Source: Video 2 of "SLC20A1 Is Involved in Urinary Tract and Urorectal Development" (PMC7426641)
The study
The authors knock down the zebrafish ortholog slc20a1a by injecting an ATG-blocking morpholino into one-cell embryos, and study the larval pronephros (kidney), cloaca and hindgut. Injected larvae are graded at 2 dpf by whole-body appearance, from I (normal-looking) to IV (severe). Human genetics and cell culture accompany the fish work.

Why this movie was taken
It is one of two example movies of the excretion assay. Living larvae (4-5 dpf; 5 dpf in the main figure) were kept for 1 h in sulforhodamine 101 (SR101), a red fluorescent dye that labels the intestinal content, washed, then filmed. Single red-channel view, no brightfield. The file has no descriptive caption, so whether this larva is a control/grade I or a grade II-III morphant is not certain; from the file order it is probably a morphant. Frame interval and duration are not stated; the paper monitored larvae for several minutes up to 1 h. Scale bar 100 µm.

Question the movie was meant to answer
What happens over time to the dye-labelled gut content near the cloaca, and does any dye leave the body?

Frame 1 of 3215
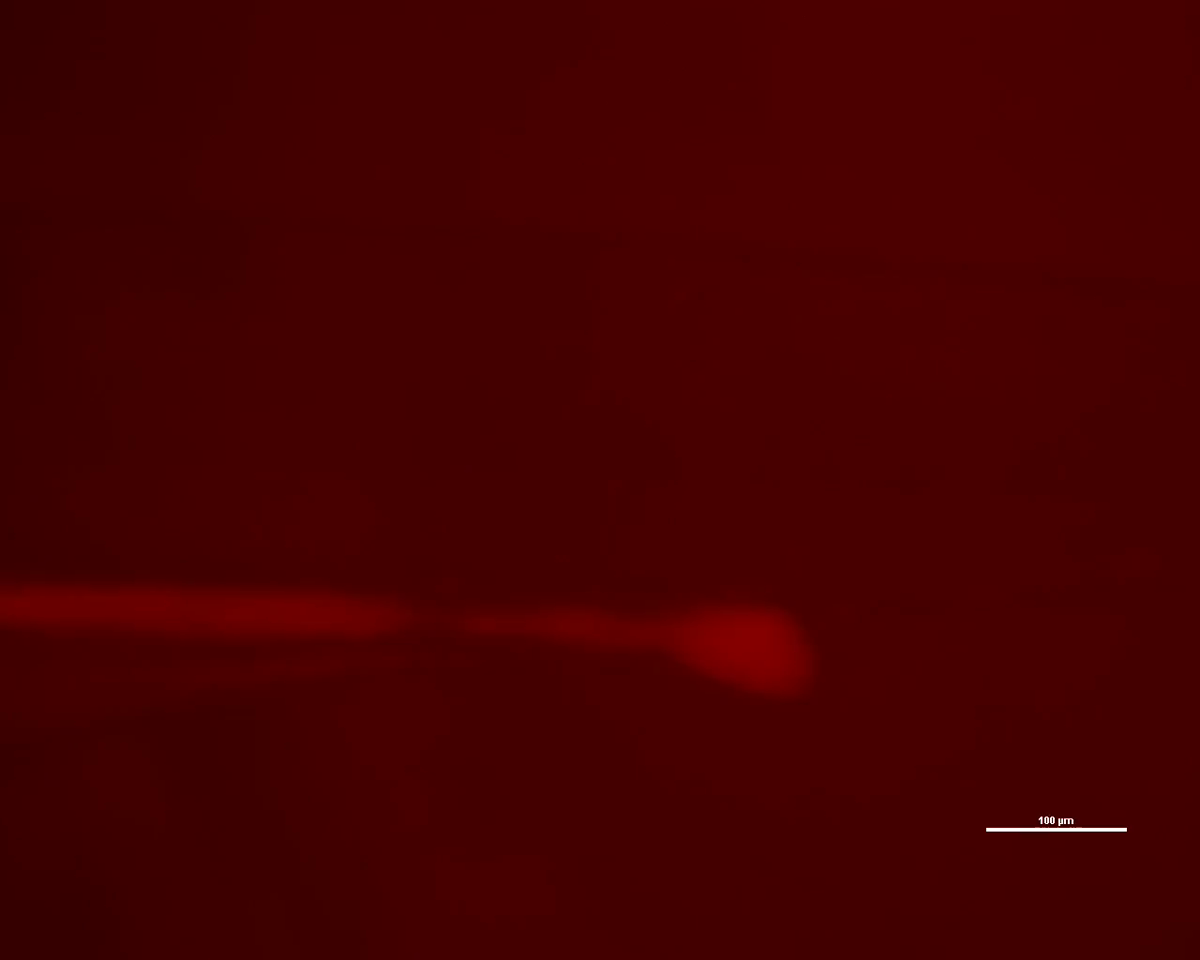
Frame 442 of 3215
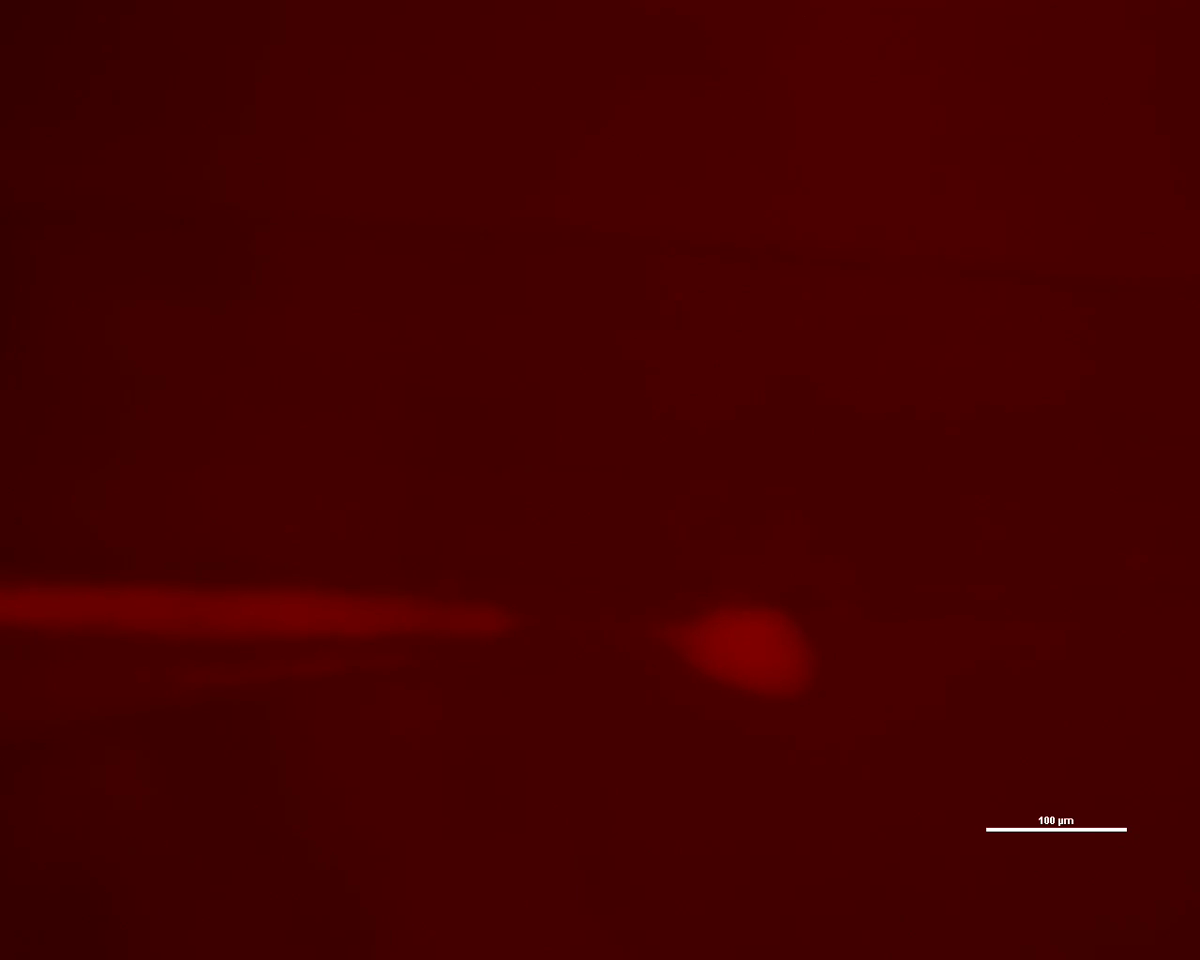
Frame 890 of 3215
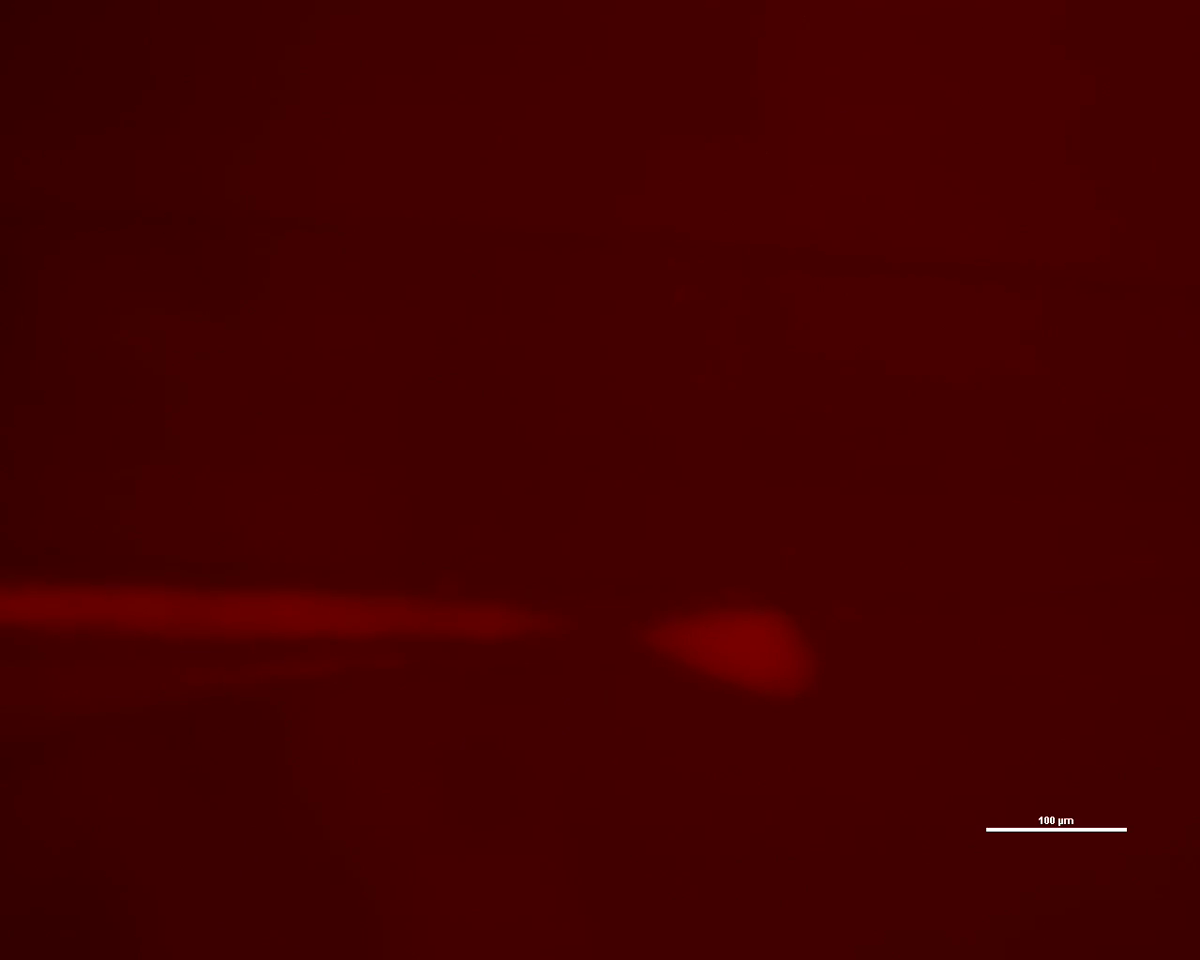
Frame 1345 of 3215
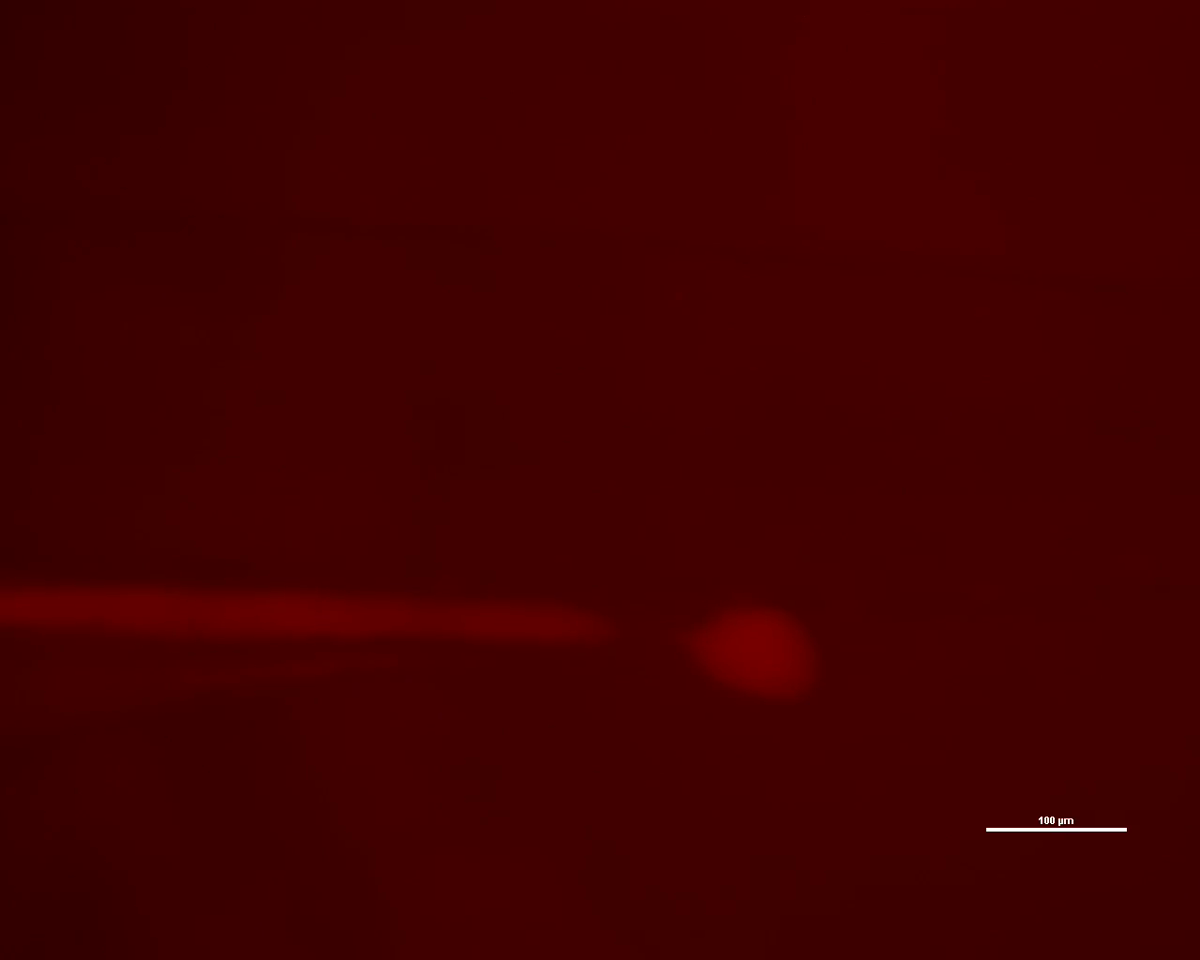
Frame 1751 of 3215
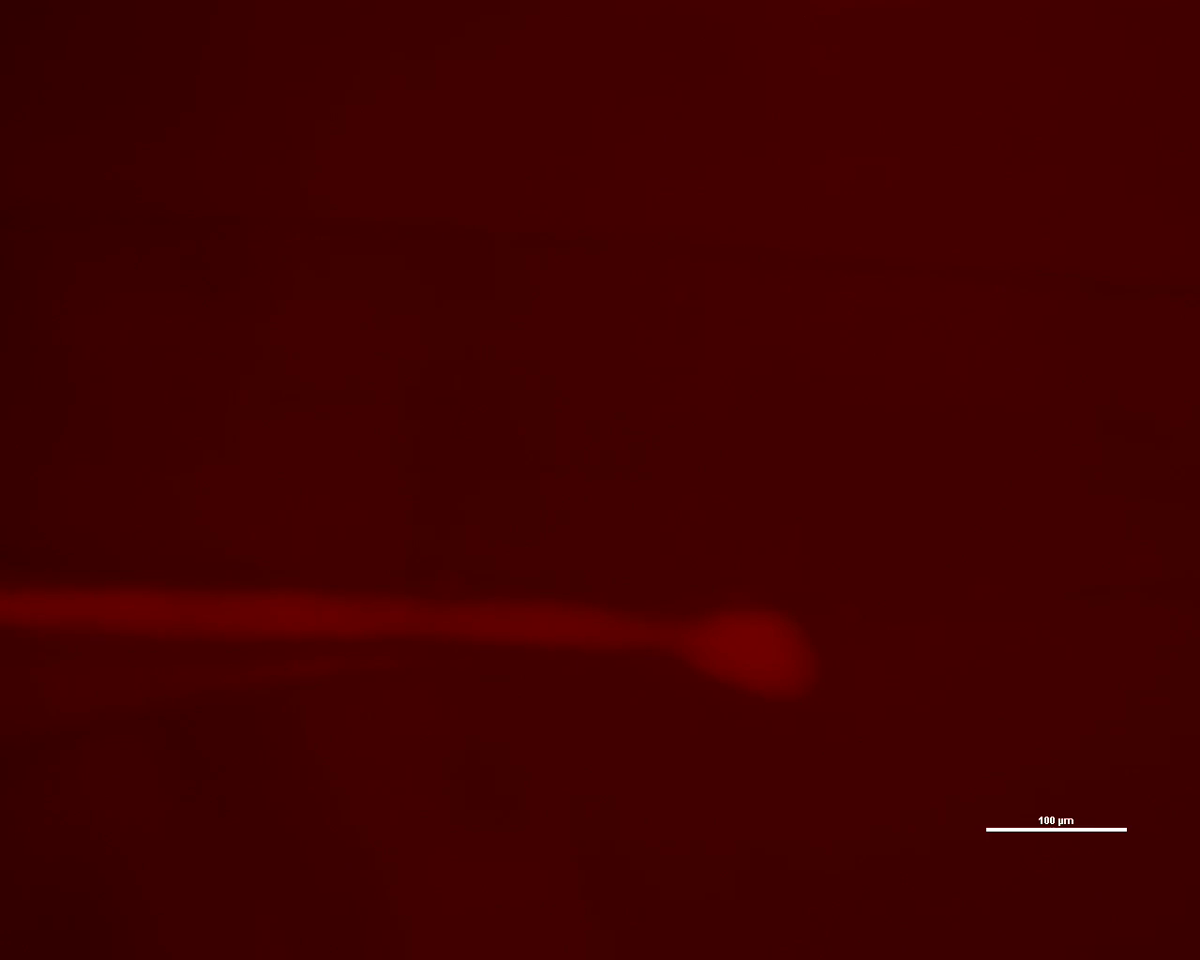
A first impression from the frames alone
The hindgut closes repeatedly at the same stretch above the pouch, suggesting an internal valve separate from the anal outlet. Seen: the dye-poor zone forms by about frame 148, persists with shifting edges to about 1480-1534, is bridged by 1624-1751, re-forms at about the same place by 2256, and is bridged again from about 2797. Every closed phase includes this stretch, and open necks are narrowest at or near it. Established: gut smooth muscle can contract locally and produce travelling waves. Inference: ordinary waves would sweep past, so repeated closure at one site favours a tonic valve that gates a terminal chamber. Two full openings are too few to prove it, and an anatomical narrowing or collapse under low pressure could also fix the site.

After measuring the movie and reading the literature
Blocked fish gut pinches shut upstream, probably peristalsis
In one zebrafish larva whose film shows a gut outlet that does not open, the stretch above its end pouch lost and regained dye twice, but that stretch moved and changed length, so ordinary gut contraction is a likelier cause than a fixed internal valve, though the gut wall was not seen.

What cannot be tested comes first. Only dye is visible, so no measurement here shows muscle contraction, a valve or passive collapse. There is one morphant larva with two closures. The control movie does not repeat the closure at the corresponding place (0 of 1).

The closures themselves are real in dye. Just above the terminal pouch, dye falls to near background in about frames 145-1561 and 2245-2839, and recovers each time. A second measurement agrees; drift and repeated frames do not explain it, although compression limits timing to about 75 frames. 'Closed' means dye-poor: the same kind of threshold missed a thin stream leaving the control.

The claim of one fixed site is only partly right. The first gap begins about 110 µm long, reopens in order along the gut, and its centre moves 57 µm toward the anus. No position stays closed for all of it. The second gap is nearly stationary and overlaps the first, which does count for a preferred region. The open neck is at times narrowest about 266 µm from the pouch end.

The original argument was that ordinary waves would sweep past, so repeated closure favours a valve. The control speaks against that premise. Rechecking to the frame edge, I found a local narrowing that held for about 700 frames before thinning appeared further along. It is incomplete and much further from the vent, so it does not match the morphant closure, but it shows that narrowing in a control gut need not sweep steadily. My first check had missed it by starting 100 pixels in.

The simplest account is therefore phasic hindgut contraction above a shut outlet. The nearest known work shows repeated calcium events, typically starting oral to a bolus, in wild-type larvae blocked at the anus (PMC8821699); normal rectal waves run both ways (PMC11611181). The second closure forms when the oral segment is fullest, which fits squeezing, but filling and collapse remain possible.

The source paper reports intact peristalsis and a closed outlet in this larva's caption, and the passages I read mention no internal closure site. Figure 3D shows an unremarked pinch in a grade I larva, by eye about 130 µm above the outlet and absent from the merge panel. This hints that such pinches are normal and transient; it is one still. What remains is a modest example of known behaviour.

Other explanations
1) Tonic internal valve above a terminal chamber, about 10%. For: best-closed positions of the 2 closures agree within about 15 px; closure 2 is nearly stationary. Against: zone up to 110 µm long, 57 µm shift, no position closed throughout closure 1, open neck not always narrowest there. Seen in 1 larva.
2) Passive narrowing or collapse as fluid moves, about 18%. For: steady advance of the dye column while the oral segment fills from 0.27 to 0.94 looks like filling; a mild narrowing at x 415-440 persists. Against: closure 2 forms with the oral segment full. Not excluded without brightfield.
3) Codec or imaging artefact creating the gap, under 2%: two measures agree, drift is small.

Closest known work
Nearest: PMC8821699 (opened, passages). Wild-type larvae with an agarose-blocked anus show repeated strong calcium events, typically oral to the bolus, plus caudal waves of 3.2 µm/s. Same: recurring activity above a blocked outlet. Differs: 8 dpf, muscle activity measured, plug not malformation. Left as new: a dye view of two upstream closures above an unopened outlet in one morphant.
PMC11611181 (opened, passages): 7 dpf kymographs; rectal end has mixed anterograde and retrograde waves; no blockage.
PMC6357389 (opened, passages): delayed bead passage near the anus in shank3 mutants.
PMC10245550 (opened, passages): chicken hindgut waves trigger cloacal contraction.
PMC11602112 and PMC10387350 (opened, passages): posterior contraction frequency; distal urinary tract. No internal hindgut valve in the passages returned.

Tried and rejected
CORRECTED: the first version said the control had no upstream closure because dye width never reached zero. That check began at x 100. From the frame edge, width does reach zero at x 0-20 (threshold effect; peak dye stays at 0.29 or more), so it is an incomplete narrowing.
CORRECTED: the control's 'three cycles each with release'. The exit signal rises 3 times (about 1081, 1981, 3061, the last weak), but the tip also starts advanced at frame 1 with no release, so tip advance and release are not one-to-one.
CORRECTED: closure 1's onset is not simply fast; the gap stretch drops within about two refreshes but keeps falling to about frame 510.
NOT USABLE: pouch dye content for flow through the neck (codec steps of about 10%; pouch dims 34%, oral column 20%, so bleaching and loss cannot be separated). A dorsal-line registration slipped 28 px along the line. Frame interval unknown, so no speed comparison. No scale bar found in Video_1, so its distances are in pixels.

